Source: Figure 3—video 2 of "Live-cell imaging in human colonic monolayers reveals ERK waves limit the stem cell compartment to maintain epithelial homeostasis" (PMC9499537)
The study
The authors grow patient-derived human colon organoids as flat monolayers, film them live, and study ERK kinase signalling in single cells and its relation to cell death, cell movement and tissue patterning. The line used is GiLA1, derived from a colonic polyp.

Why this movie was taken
It is the DMSO-only (vehicle) control for a companion movie with the EGFR inhibitor gefitinib; both belong to an analysis of the monolayer around an apoptotic event. The dying cell is not marked in the frames. Left (640S, purple): H2B-iRFP670, nuclei. Right (561S, white): ERK-KTR-mRuby2, an ERK activity reporter; signal mostly in the nucleus means low ERK activity, mostly in the cytoplasm means high activity. Both panels show the same field. The caption gives one image every 15 min for 105 min, but the printed clock runs from 0 to 120 min. Scale bar 100 µm.

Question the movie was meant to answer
Without inhibitor, how do ERK activity and cell positions change over time, if at all, in the monolayer around a dying cell?

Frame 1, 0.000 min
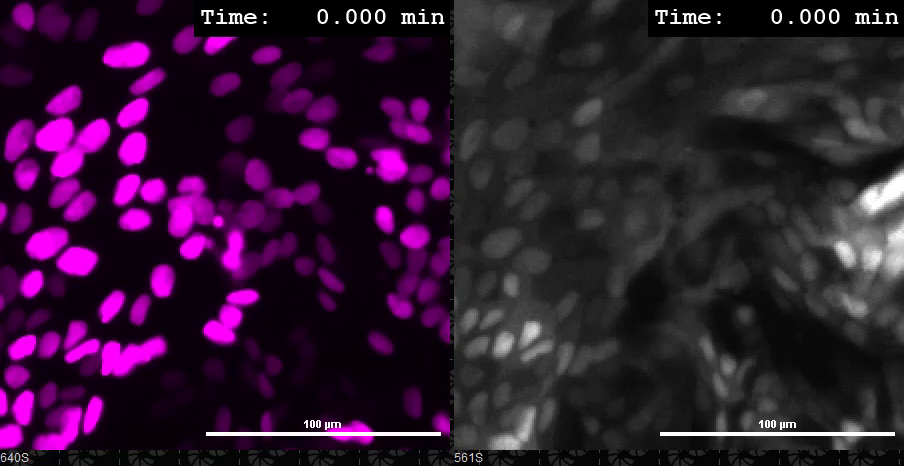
This is a sheet of human colonic epithelial cells grown flat from a polyp-derived organoid. In such epithelia, ligands binding EGFR drive Ras-Raf-MEK-ERK signalling, which supports survival, proliferation and movement. Active ERK phosphorylates the KTR and shifts it out of the nucleus, so each cell reports its own activity, while H2B marks nuclear position and chromatin condensation. In other epithelia, a dying cell can trigger ERK activation in its neighbours, often through EGFR, as they close in and extrude it. With vehicle alone EGFR is uninhibited, so any such response should be able to run.

At this starting point the sheet is uneven. In the sparser area, cells have large, oval, well-spaced nuclei, as expected of spread cells, and many hold KTR brighter in the nucleus than around it, indicating low ERK activity. Crowded patches have smaller, closely packed nuclei, many also KTR-rich. Between them, some cells carry KTR in elongated cytoplasm with less distinct nuclei, perhaps higher ERK, though overlapping cells make this uncertain. There, overlapping nuclei sit beside a small, round, compact H2B body and a bright, irregular one, probably apoptotic chromatin; a second clump with a fragment lies in a more distant group. Either could be the unmarked death. One frame cannot show whether neighbours are responding.

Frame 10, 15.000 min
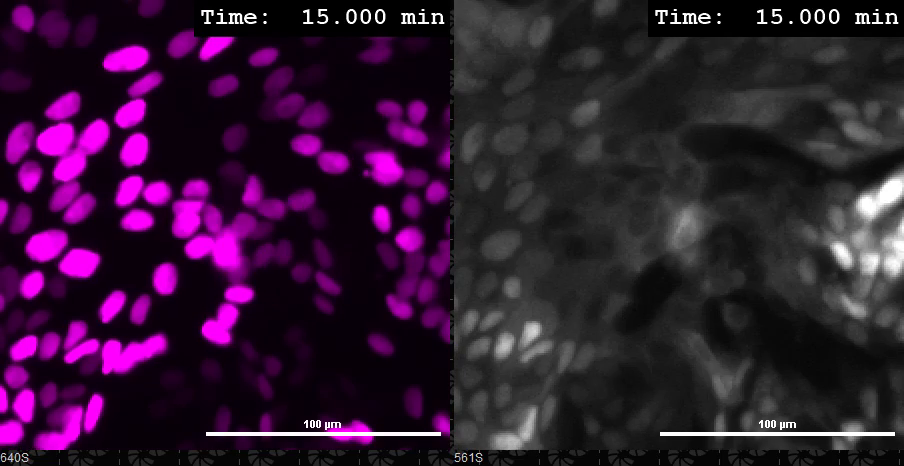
The cells around the central chromatin debris are converging on it, and a local ERK response appears to be starting. The small round H2B body and the irregular one beside it are no longer separate. In their place is a broad, blurred mass with a new KTR-bright spot over it, probably a dying cell rounding up and being squeezed out of the focal plane. The nearest nuclei have moved several micrometres inward, and one now tapers. Nuclei on several sides shift inward too, less on the sparse side, so this is not simple stage drift.

Close to this site several nuclei now look dark against brighter KTR cytoplasm, including some on the sparse side that were KTR-rich, suggesting ERK activation. More distant sparse cells keep nuclear KTR, as expected of a short-range signal, plausibly EGFR ligand from the dying cell or its neighbours. Blur and overlap limit this reading. The second clump barely changes shape, so the central site is the likelier death.

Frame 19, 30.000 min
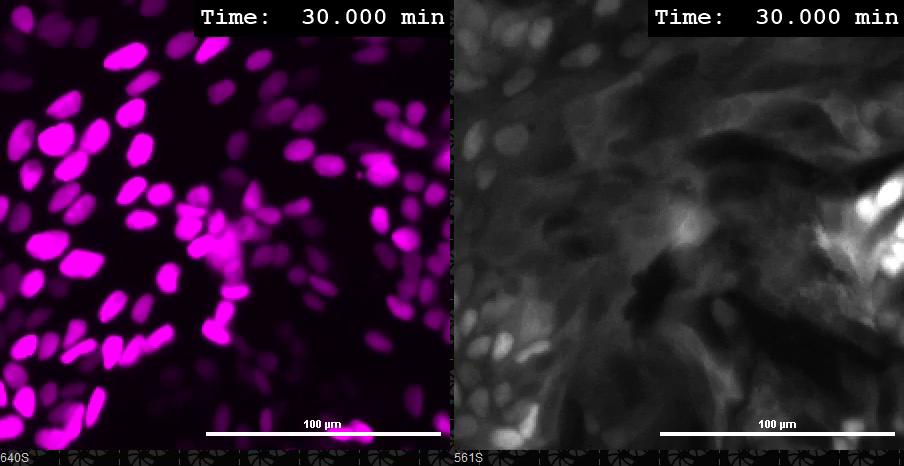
ERK activation is now spreading outward as a roughly radial wave, well beyond the dying cell's immediate neighbours. Cells on the sparse side, in the upper part of the sheet and in the near part of the very bright crowded patch have lost nuclear KTR, and the reporter now fills their cytoplasm. Their H2B nuclei remain in place and in focus, so this is export, not cell loss. Nuclear KTR persists mainly farther out, so the boundary has moved from roughly 50 to 80 µm from the central site. This corrects my earlier short-range reading. Successive recruitment suggests cell-to-cell relay, probably ERK-driven shedding of EGFR ligands, although diffusion from one source is possible.

Nuclei on opposite sides have moved another 1–3 µm inward, while the farthest barely move. Neighbours probably pull or crawl toward the site. The central H2B mass and its KTR spot are more diffuse, consistent with continuing extrusion, though one focal plane cannot prove it.

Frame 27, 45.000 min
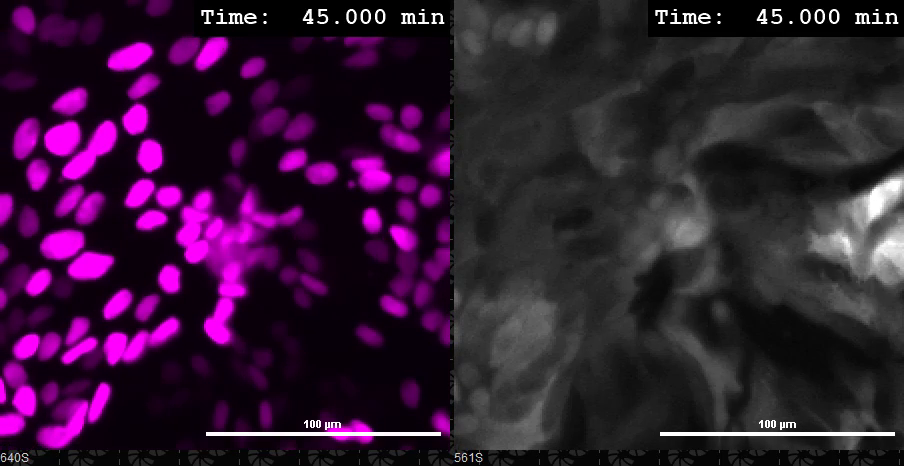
The ERK wave keeps travelling and is now becoming a ring: its leading edge reaches roughly 100 µm from the death site while cells closest to the centre start to switch off. In the distant crowded group on the sparse side, and in the very bright patch opposite, KTR has moved out of most nuclei into the cytoplasm, while H2B shows those nuclei still in place. Clear nuclear KTR survives mainly in the far corner cells, about 110 µm away. The front has gained about 20–25 µm, similar to or slightly less than before; its position is too uncertain, so near the field edge, to separate relay from slowing diffusion.

Behind it, most measurable cells within about 35 µm, which lost nuclear KTR at 15 min, have re-imported it, and about half of those at 35–65 µm have too. These early responders were therefore active for roughly 30 min, probably ended by negative feedback, receptor internalisation or ligand loss. Some KTR-bright rounded bodies beside the centre coincide with H2B nuclei, so they are probably recovering neighbours rather than cell fragments.

Movement strengthens and reaches farther: nuclei on most sides shift about 1–5 µm inward, least on the sparse side, plausibly because ERK promotes crawling or contractility, or because inner cells pull on outer ones. At the centre, the H2B haze spreads among crowded nuclei.

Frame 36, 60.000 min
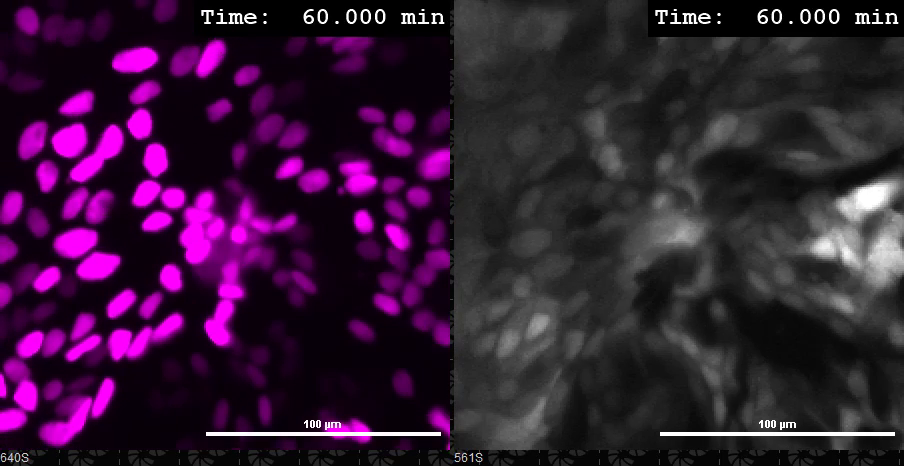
ERK activity is now falling across much of the sheet, in a centre-to-edge order, so the wave is a pulse with a trailing edge that follows its front. KTR has returned to nuclei in the cells above the death site, across the near part of the opposite, very bright patch and in much of the crowded group on the sparse side; almost all cells within about 80 µm have recovered. Farther out, about a third still hold KTR in the cytoplasm, and a few corner cells about 100–115 µm away have only now exported it, so the front is still arriving there. H2B nuclei stay sharp, so refocusing is an unlikely cause. Cells near the centre were active for about 30–45 min and later responders for about 15–30 min, within 15 min sampling. Ligand loss, EGFR internalisation and negative feedback with dephosphorylation could all end the pulse.

Convergence outlasts activity in the inner cells and is now strongest farther out: many outer nuclei shift another 2–6 µm inward, while those already packed near the centre move less. Peak movement thus follows the wave outward, roughly one interval behind activation, as expected if ERK promotes crawling or contractility, although tension passed outward from the centre would look similar. The central H2B haze dims, consistent with the dying cell leaving the focal plane. The KTR patch there does not fade but brightens and widens over the packed nuclei, so at least part of it probably belongs to living neighbours.

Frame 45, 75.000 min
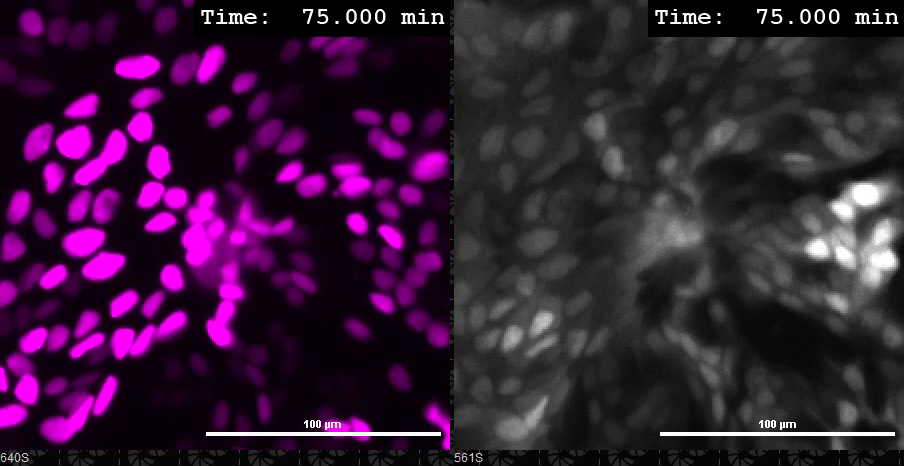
ERK activity has now fallen across almost the whole sheet, completing the pulse. The outermost cells, on the sparse side, at the upper edge and in the far part of the very bright patch, still held diffuse or cytoplasmic KTR at 60 min; KTR now fills their nuclei sharply, while H2B shows those nuclei unchanged in focus. Recovery has therefore followed activation from centre to edge. Each cell probably switches ERK off some time after the wave reaches it, through negative feedback, receptor internalisation or ligand loss, and no second wave is visible.

Convergence continues despite low ERK, but slows: outer nuclei on opposite sides shift about 2–3 µm inward, and those packed near the centre 1 µm or less. Residual tension probably still draws the sheet in while crowding resists. The central H2B and KTR haze persists, so the dying cell's material is probably still lying above the sheet.

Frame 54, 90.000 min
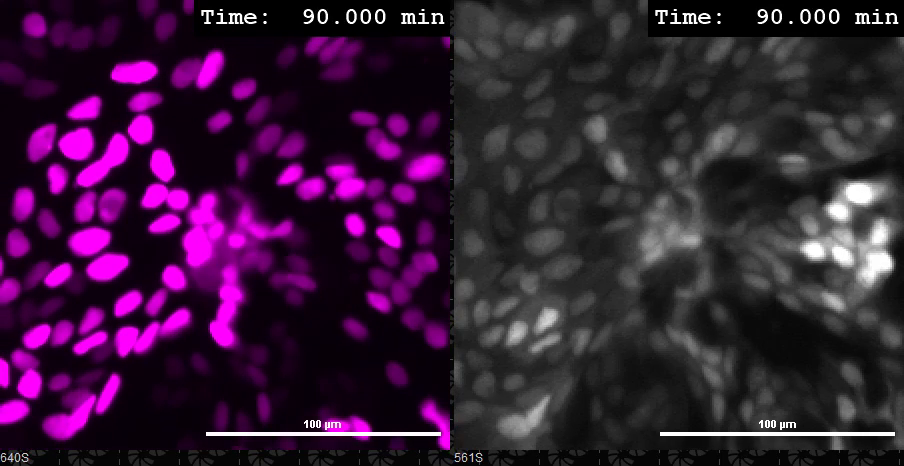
ERK stays low across the sheet, and the innermost cells now appear to have switched off as well. At the death site, the KTR smear resolves into several rounded, KTR-rich bodies over the packed H2B nuclei, with curved cytoplasm beside them, so these cells have probably re-imported the reporter. This revises my last note: part of that KTR haze was probably neighbours' cytoplasm rather than dying-cell material. A small focus change could also sharpen it, but the H2B haze around these nuclei persists, so some material probably still lies out of plane. Farther out, KTR remains nuclear and no second wave starts, as expected if the trigger is spent or cells are temporarily refractory.

Convergence continues at about 1–3 µm per interval: sparse-side nuclei drift toward the site and those on the opposite side move inward to meet them, while the central cluster hardly shifts. The inward pull therefore outlasts the ERK pulse by at least 15 min across the sheet, probably through residual tension or slow crawling.

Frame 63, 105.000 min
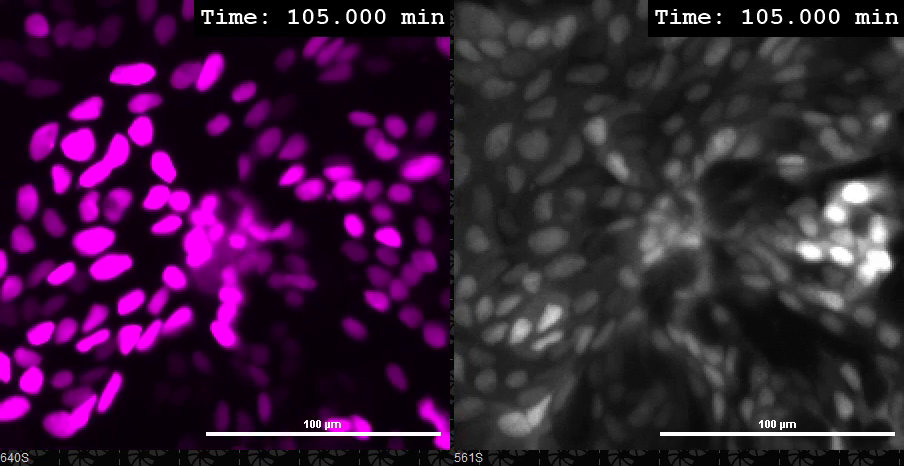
The sheet stays in its low-ERK state while the inward pull weakens. KTR remains concentrated in nuclei on the sparse side, at the upper edge and in the very bright patch, with no new wave leaving the death site. Since the innermost cells began reverting at 45 min and the outer ones by 75 min, this quiet period argues against sustained or repeated release of activating ligand here, though refractory cells could also ignore a remaining signal.

Convergence is not over. Sparse-side nuclei move about 1–2 µm toward the centre and several on the opposite side about 1 µm to meet them, while upper nuclei mostly move 1 µm or less and the packed central cluster barely shifts. Residual tension or slow crawling probably continues against central crowding. The H2B haze there is unchanged, so clearance of the dying cell's material cannot be confirmed.

One sparse-side nucleus, whose H2B-poor hollow has been growing since about 60 min, now becomes indented as the hollow opens to one side, perhaps pressed by a vacuole or an overlapping body. Its neighbours show no ERK response, so there is no sign of a second death.

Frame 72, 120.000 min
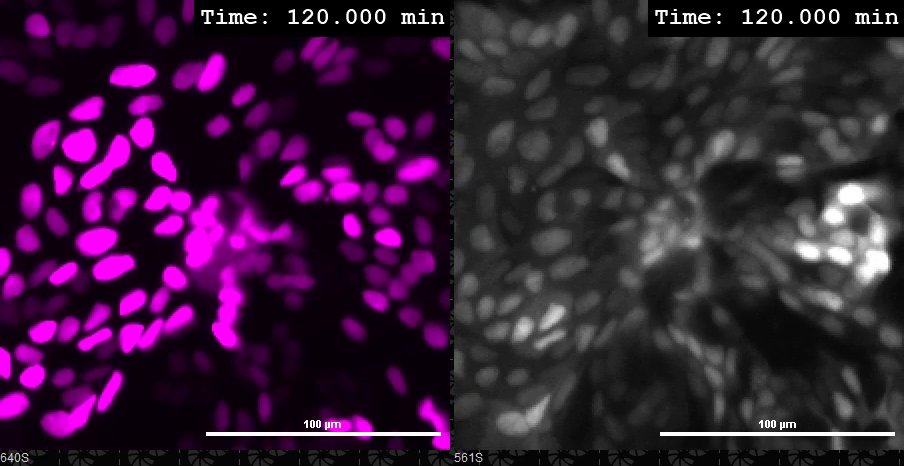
The sheet ends the movie in a low-ERK state, still creeping inward. KTR remains mostly nuclear from the packed centre to the far cells, so no second wave has followed the pulse in the 75 min since the innermost cells began reverting. Either the trigger is spent or the cells remain refractory.

Movement is now slow and uneven: the outer sparse-side nuclei still move about 1 µm or less toward the death site and several opposite ones about 0.5 µm to meet them, while the central cluster hardly moves. Residual tension or slow crawling probably continues against crowding. The H2B haze persists, so completed extrusion is still unproven.

The indented sparse-side nucleus deepens its notch without fragmenting, and its neighbours keep nuclear KTR, which fits deformation better than death.

Overall, with EGFR uninhibited, one transient ERK wave crossed the sheet and convergence outlasted it. That order is compatible with ERK promoting movement, but this movie alone cannot test whether EGFR signalling is required.

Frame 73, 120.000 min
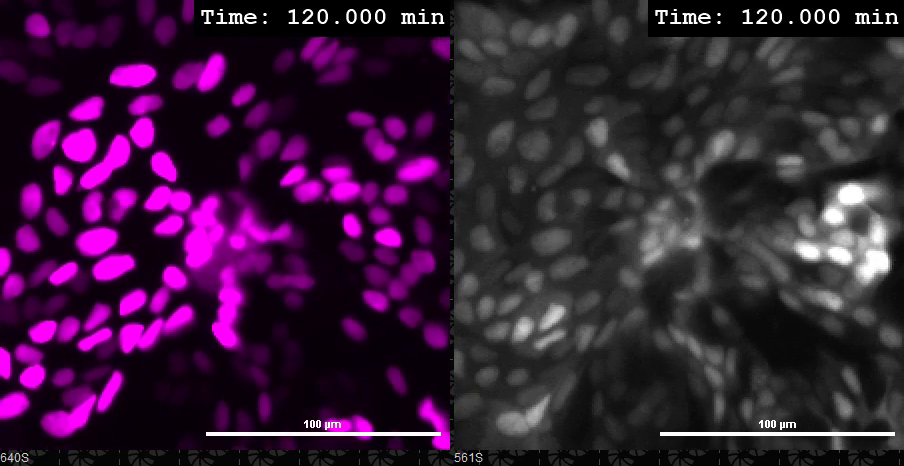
No biological time passes here: the clock still reads 120 min and every H2B nucleus and KTR pattern is the same as before, so this is a repeat of the last image. The stillness therefore does not show that convergence has stopped or that ERK has stayed low any longer.

The sheet's final state stands as described: KTR is mostly nuclear, nuclei are packed around the death site, and H2B haze remains there. Whether the inward pull would fade fully, whether the cells could fire a second ERK wave, and whether the dying cell is finally shed all lie beyond this record.

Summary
In this human colonic sheet, ERK can respond to a local event and then switch itself off while the tissue remodels. At 0 min many cells held nuclear KTR (low ERK), and probable apoptotic chromatin lay near the centre. By 15 min that chromatin had become a diffuse mass, and cells out to about 50 µm were exporting KTR. Export spread to roughly 80 µm by 30 min and 100 µm by 45 min, while H2B nuclei stayed in place. Relay by shed EGFR ligand would explain this, but the front positions are too coarse to exclude diffusion. Recovery followed as a trailing edge: the innermost measurable cells re-imported KTR at 45 min, most cells within about 80 µm by 60 min, and almost all by 75 min, while the last corner cells responded only at 60 min. Individual cells were active for about 15–45 min; no second wave followed. Nuclei on most sides moved inward, typically by 5–18 µm in total (median about 11 µm), fastest between 30 and 60 min and 1 µm or less per interval by the end. The closest cells moved as soon as ERK rose; farther out, peak movement came roughly one interval after local activation. Convergence outlasted ERK activity, probably through tension or crawling. Extrusion is plausible but unproven.

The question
Without inhibitor, ERK activity rose in a transient, outward-travelling ring around the probable dying cell, and surrounding cells moved toward it. KTR was mostly nuclear at 0 min in the sparse area, cytoplasmic across the middle of the sheet at 30 min, cytoplasmic mainly in a ring farther out at 45 min, and nuclear again from 75 to 120 min. Nuclear positions at 0, 30, 75 and 105 min show the convergence. The movie answers the descriptive question clearly for outer cells, but only partly for the nearest neighbours, where overlap and haze hide the KTR. The death itself is inferred because it is unmarked. In the gefitinib companion a nucleus near the centre breaks into fragments by 30 min, yet KTR stays nuclear throughout (median nuclear-to-cytoplasmic ratio 1.58–1.62) and net convergence is about 0.2 µm, against about 12 µm here. That supports a need for EGFR signalling in both the wave and the movement, as in apoptosis-triggered ERK waves in mammary epithelium (PMC11308913). With one field each, it does not show that this death caused this wave, or that ERK itself drives the movement.

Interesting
1. The sheet does not recoil after ERK falls: nuclei keep their inward positions, and creep slightly farther in, to 120 min. Junctions or adhesions may have remodelled to lock in the new packing. Confidence is high in the movement, low in the cause. Laser ablation and myosin inhibition after 75 min would test for stored tension.

2. KTR is more strongly nuclear at 105–120 min than at 0 min: among tracked cells that began with nuclear KTR, the median nuclear-to-cytoplasmic ratio rises from about 1.55 to 1.85, including in the upper sheet. Negative feedback may push ERK below its earlier level. Confidence is moderate to low, given possible focus change and crowding. Longer pre-event imaging and EGF re-challenge would test overshoot and refractoriness.

3. KTR-poor areas beside the centre, present from 0 min, shrink as the sheet converges, from about 1,500 to 780 µm² within 60 µm of the centre. The upper one contains H2B nuclei, so it probably holds cells expressing little reporter; the others could be gaps or cells out of focus. Confidence is high in the shrinkage, low in their identity. A membrane dye with z-stacks would distinguish them.

